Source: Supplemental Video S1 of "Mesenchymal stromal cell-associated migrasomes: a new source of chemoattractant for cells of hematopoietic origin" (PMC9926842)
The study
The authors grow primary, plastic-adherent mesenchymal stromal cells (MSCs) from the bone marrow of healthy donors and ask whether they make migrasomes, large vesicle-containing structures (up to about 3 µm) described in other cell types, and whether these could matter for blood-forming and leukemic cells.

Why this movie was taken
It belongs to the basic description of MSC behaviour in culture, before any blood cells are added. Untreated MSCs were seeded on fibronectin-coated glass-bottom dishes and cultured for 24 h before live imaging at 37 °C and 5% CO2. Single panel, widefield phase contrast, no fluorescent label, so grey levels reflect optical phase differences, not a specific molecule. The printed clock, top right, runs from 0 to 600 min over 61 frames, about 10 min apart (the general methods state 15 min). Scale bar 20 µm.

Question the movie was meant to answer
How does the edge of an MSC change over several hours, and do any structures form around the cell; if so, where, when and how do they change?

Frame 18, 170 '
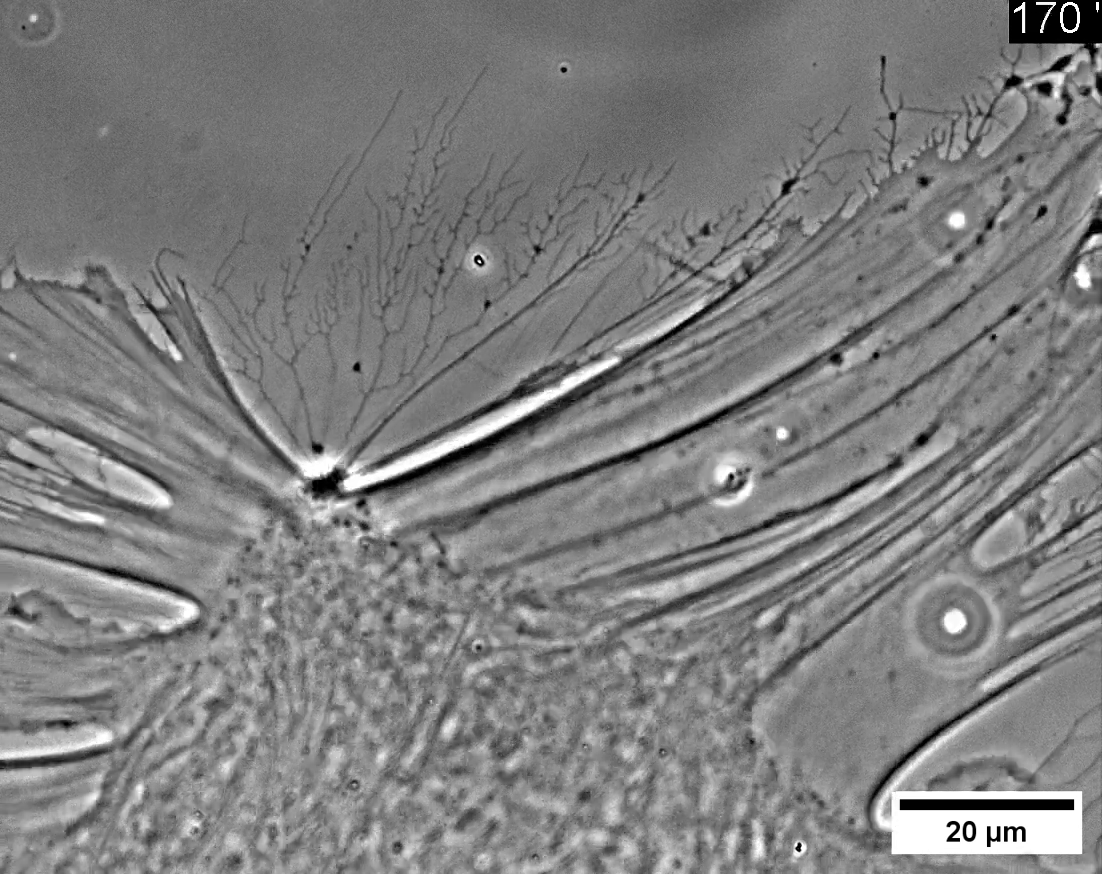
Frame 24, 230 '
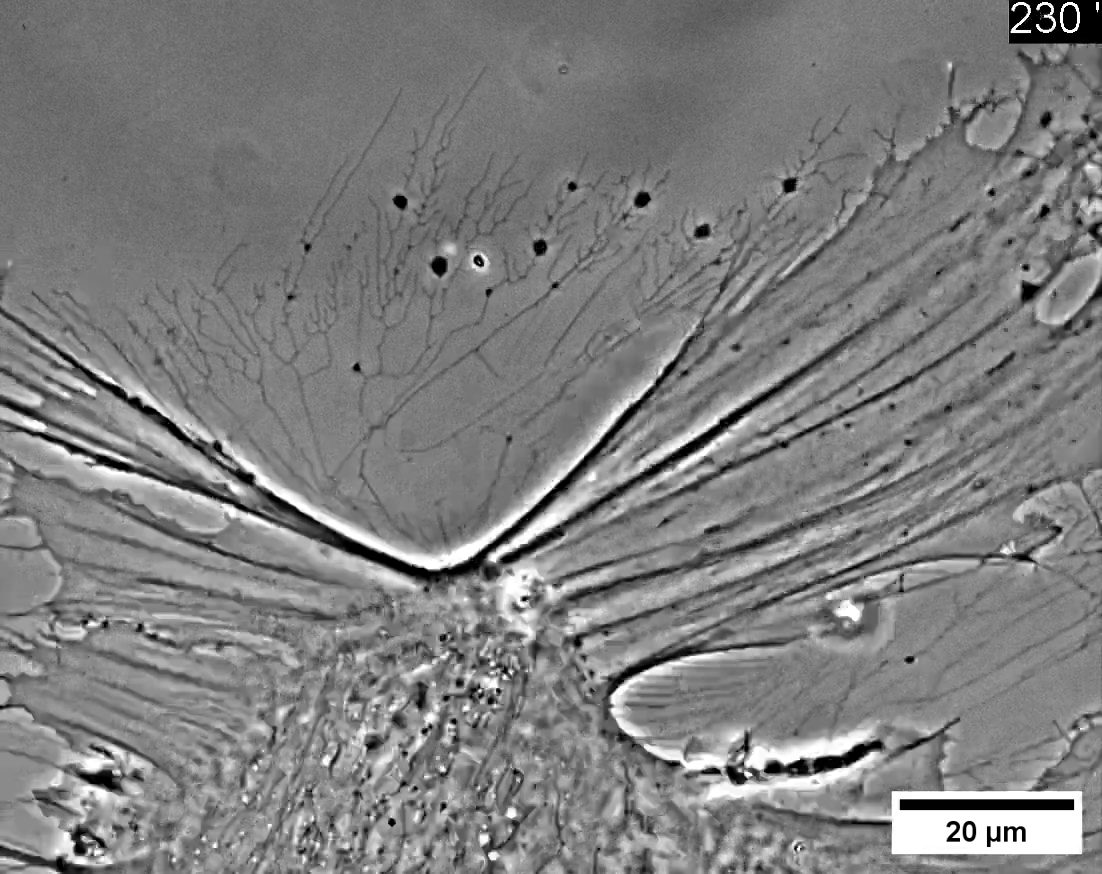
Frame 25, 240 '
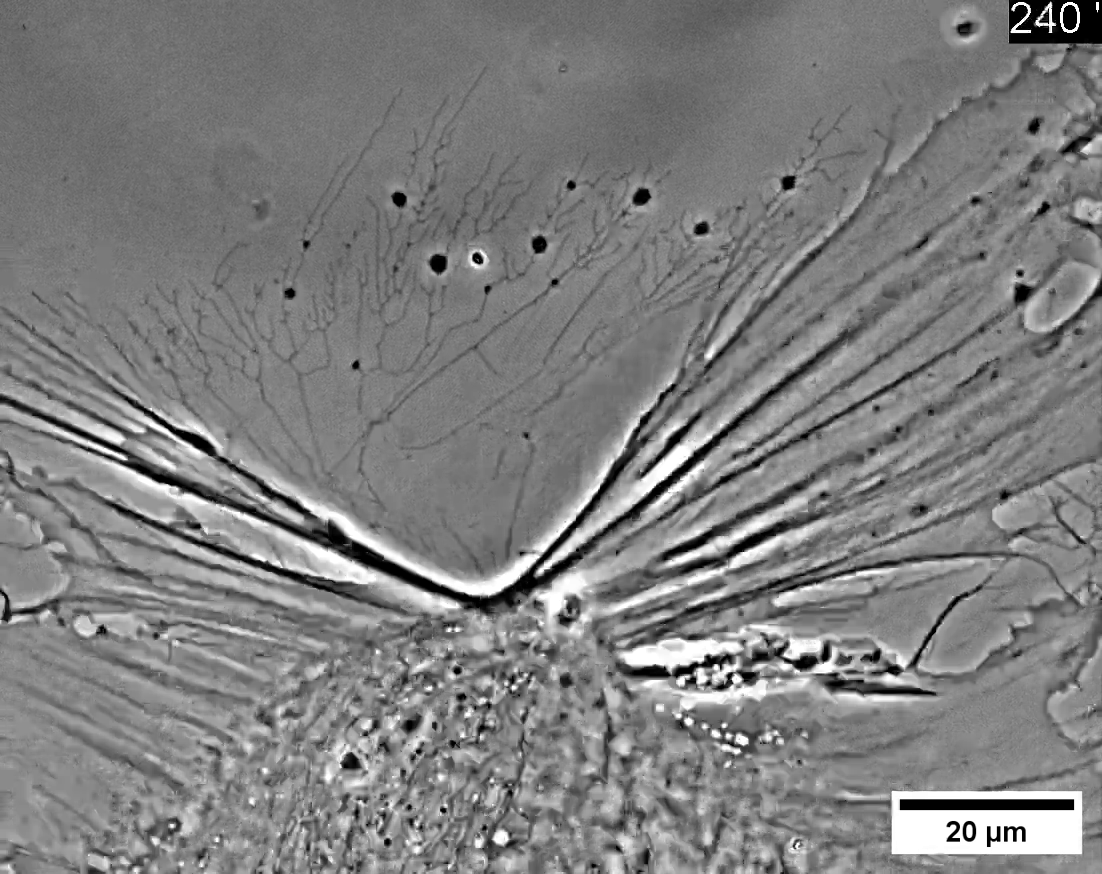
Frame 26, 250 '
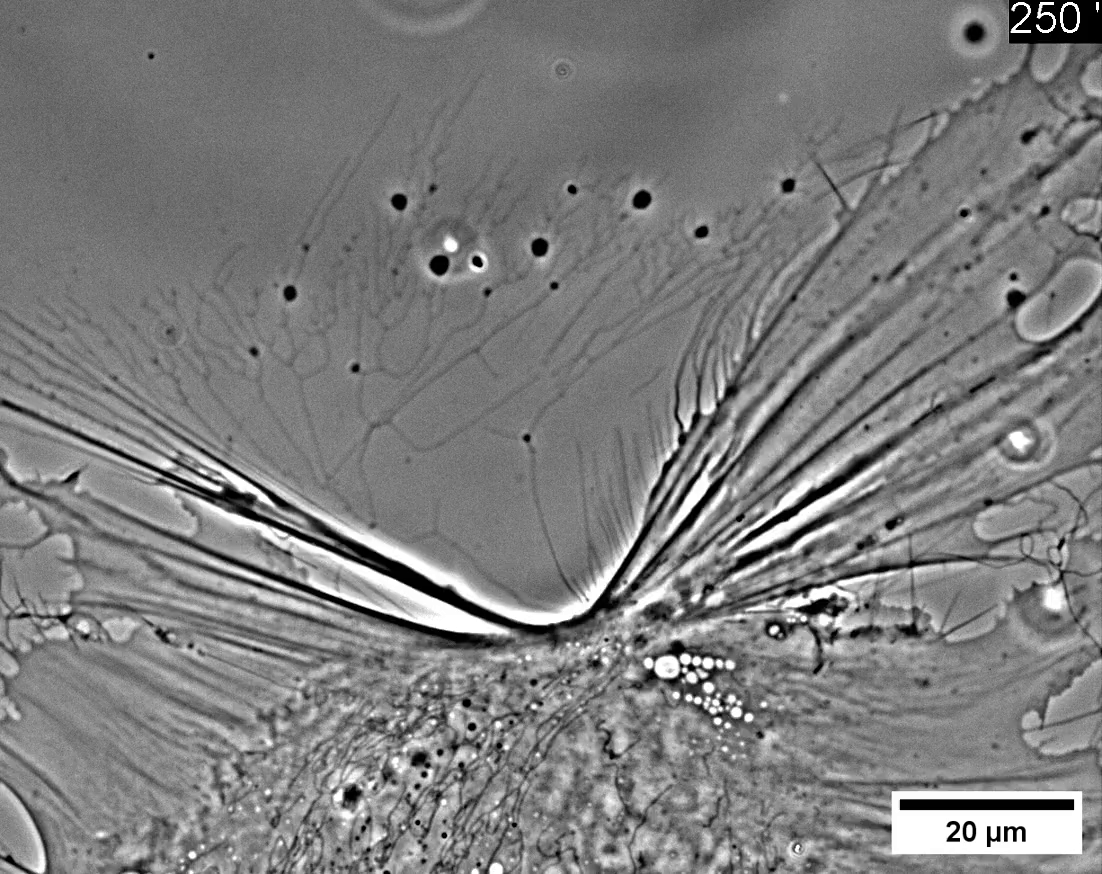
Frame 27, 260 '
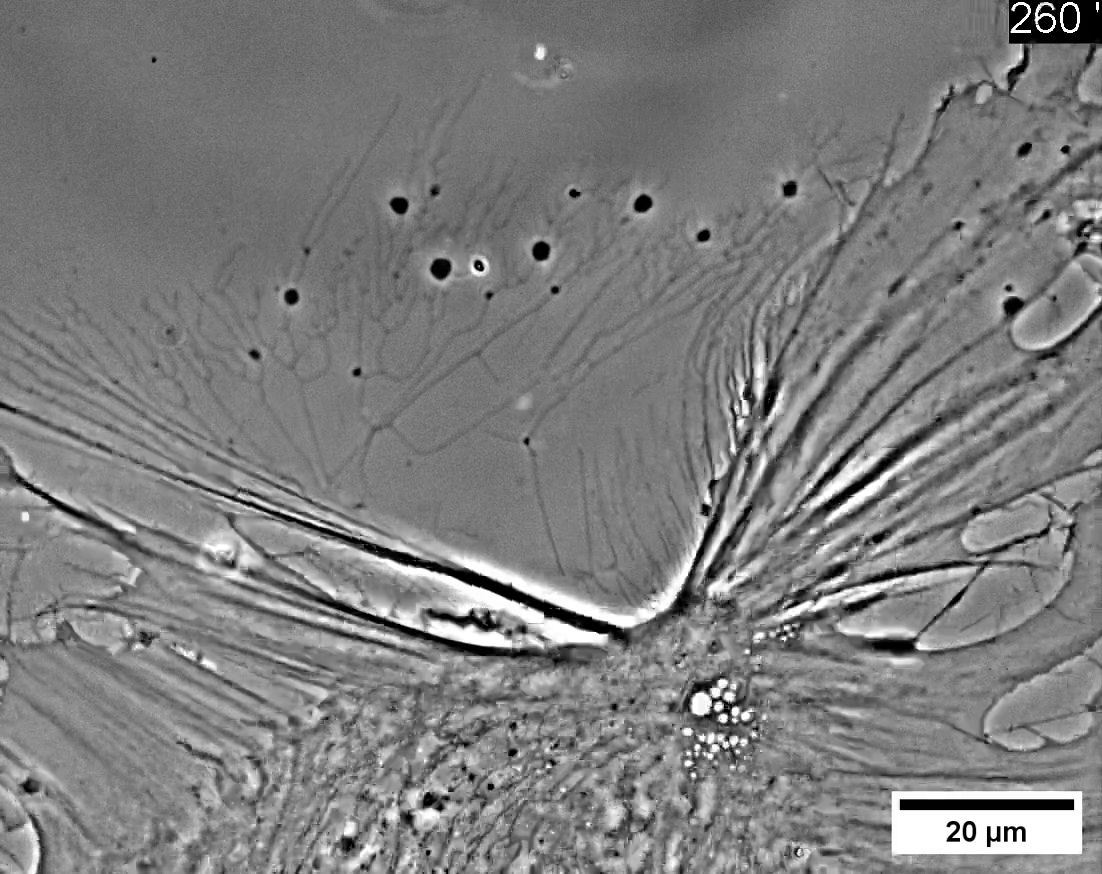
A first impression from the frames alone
Swelling looks nearly synchronous and coincides with a large pull on the network followed by a standstill. Seen: the left and central fibres of the upper network were bare by about 70-100 min and those further right only by about 130-170 min, yet bodies on both become distinct together at roughly 180-220 min. In this window the fibre node is drawn back about 16 µm, opens into a taut arc, then stalls. If swelling followed a fixed delay after exposure, the older fibres should lead. Inference: a shared trigger such as a tension change, cytoplasm pushed into fibres, or loss of outflow to the cell may start growth. Focus changes could exaggerate the synchrony.

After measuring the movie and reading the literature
Fibre swellings start in sequence, not all together
On thin fibres left by one retracting stromal cell, ten beads began to swell one after another from right to left over about two hours; four of them started within 8 minutes as a strong pull ended, but a grouping that tight can arise by chance, so a shared trigger is not shown.

When this stromal cell pulls its edge inward it leaves branched fibres on the glass, and small knots on them grow into round bodies. The first reader thought the knots swell almost together, whatever the age of their fibre, because of a large pull.

The evidence against that comes first. I timed ten bodies in registered frames. Starts ran from 154 to 281 min. Four of ten, all central, began within 8 min (197-205 min), but ten starts scattered at random over the same period give such a group in about 13% of draws. Two of ten began at or before the pull, and four of ten 30-80 min after it ended. The starts ran right to left across the network (Spearman -0.94, ten bodies): a sequence rather than one event. The two earliest are the least certain, because contrast shifts at 150-160 min.

What holds is the pull itself, about 20 µm between 160 and 200 min followed by a standstill to 230 min, and the four central bodies starting as it ended although their fibres were bared about 70 min apart. A neighbouring small body kept its size throughout, so focus does not explain growth.

The reader was also right that a fixed delay fails in this cell: for the eight bodies with usable exposure times, onset did not rise with exposure (slope -0.34±0.37; lags 24-181 min), although the comparison of spreads alone is only suggestive (p=0.065). In the one other movie where both times could be read, S2, onset did follow exposure (slope 0.82±0.12, 18 bodies). The pattern therefore repeats in 0 of 1 testable movie.

I then tested a local version, in which each body starts when its nearest cell edge withdraws fastest. It was not supported: correlation 0.61, p=0.06, and in six of ten bodies the withdrawal came after the start. Later edge movements of similar size brought only small changes in grown bodies, though these may no longer respond.

Cause is untested. Phase contrast shows neither tension nor flow, and the deciding experiments (cutting fibres, blocking myosin, a tension probe) cannot be done from a movie.

The paper shows this movie in Fig. 1I and describes maturation after retraction, but I found no timing against exposure or pull; Fig. 5 concerns other movies. The nearest paper, PMC9950420, already links a sudden tension rise to swelling on artificial tubes. What remains new is a description of one cell: growth starts that run across the network and do not follow exposure.

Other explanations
1. Shared pull or tension trigger (about 15%). For: 4 of 10 bodies start as the pull ends, despite exposures spread over about 70 min; an abrupt tension rise makes swellings on artificial membrane tubes (PMC9950420). Against: 6 of 10 start outside that moment, 2 of them at or before the pull began; clustering within chance; later edge movements (17-26 µm at x=600-660 by 260 min; about 20 µm at 450-550 min) were followed by no regrowth of D and small changes elsewhere (F 13.7 to 15.5, H 7.9 to 8.9, I 3.2 to 4.6, E 7.8 to 6.3 µm³), though grown bodies may no longer respond. Deciding test (laser cutting, myosin inhibition, tension probe) cannot be run here.
2. Outflow loss or cytoplasm pushed into fibres when the node opens at 190-200 min (about 10%). For: most growth of C, E, F, M follows it. Against: the same 6 of 10 starts; flow is invisible in phase contrast, so untested.
3. Fixed delay after exposure in S1 (about 5%). For: S2 slope 0.82. Against: S1 slope -0.34±0.37 and lags 24-181 min.
4. Focus or display artefact (about 5%). For: contrast steps at 150-160 and about 250 min. Against: J constant; bodies persist at 1.3-3 µm.
5. Recording-wide clock such as medium change or light (about 5%). Against: S1 starts 154-281 min, S2 240-500 min.

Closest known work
Nearest opened: PMC9950420 (passages). Same: migrasomes form as small swellings that then grow, and an abrupt tension rise can make swellings. Differs: the tension jump was made on tubes pulled from membrane vesicles; in the passages read there is no timing of many bodies against exposure and edge movement of one cell. What is left as new is only descriptive: in one cell, growth starts ran right to left and did not follow exposure.
PMC7617726 (opened by passages): review with the same mechanism.
PMC10397319 (opened by passages): PI(4,5)P2 and Rab35 gather at branch points before growth, a local chemical route to onset.
PMC7400516, PMC10120322 and PMC11473597: seen in search lists only, not opened. Searches for synchronous or mechanically triggered growth gave no direct report; titles and abstracts only.

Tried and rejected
Focus artefact: not supported, body J constant. Drift: corrected on the glass mark. Fixed delay in S1: rejected by slope and lag range. Synchrony beyond chance: not shown. Local edge withdrawal as the timer: not supported. Automatic exposure times in S1 were unreliable where a body was already present or the edge returned, so eye readings were used; S2 automatic values contain a few errors, hence the hand list. Bodies B, L (both full size within one frame) and O (not segmented) were left out. Thresholded edge trace is good at the node arc but noisy after about 280 min and incomplete near K.

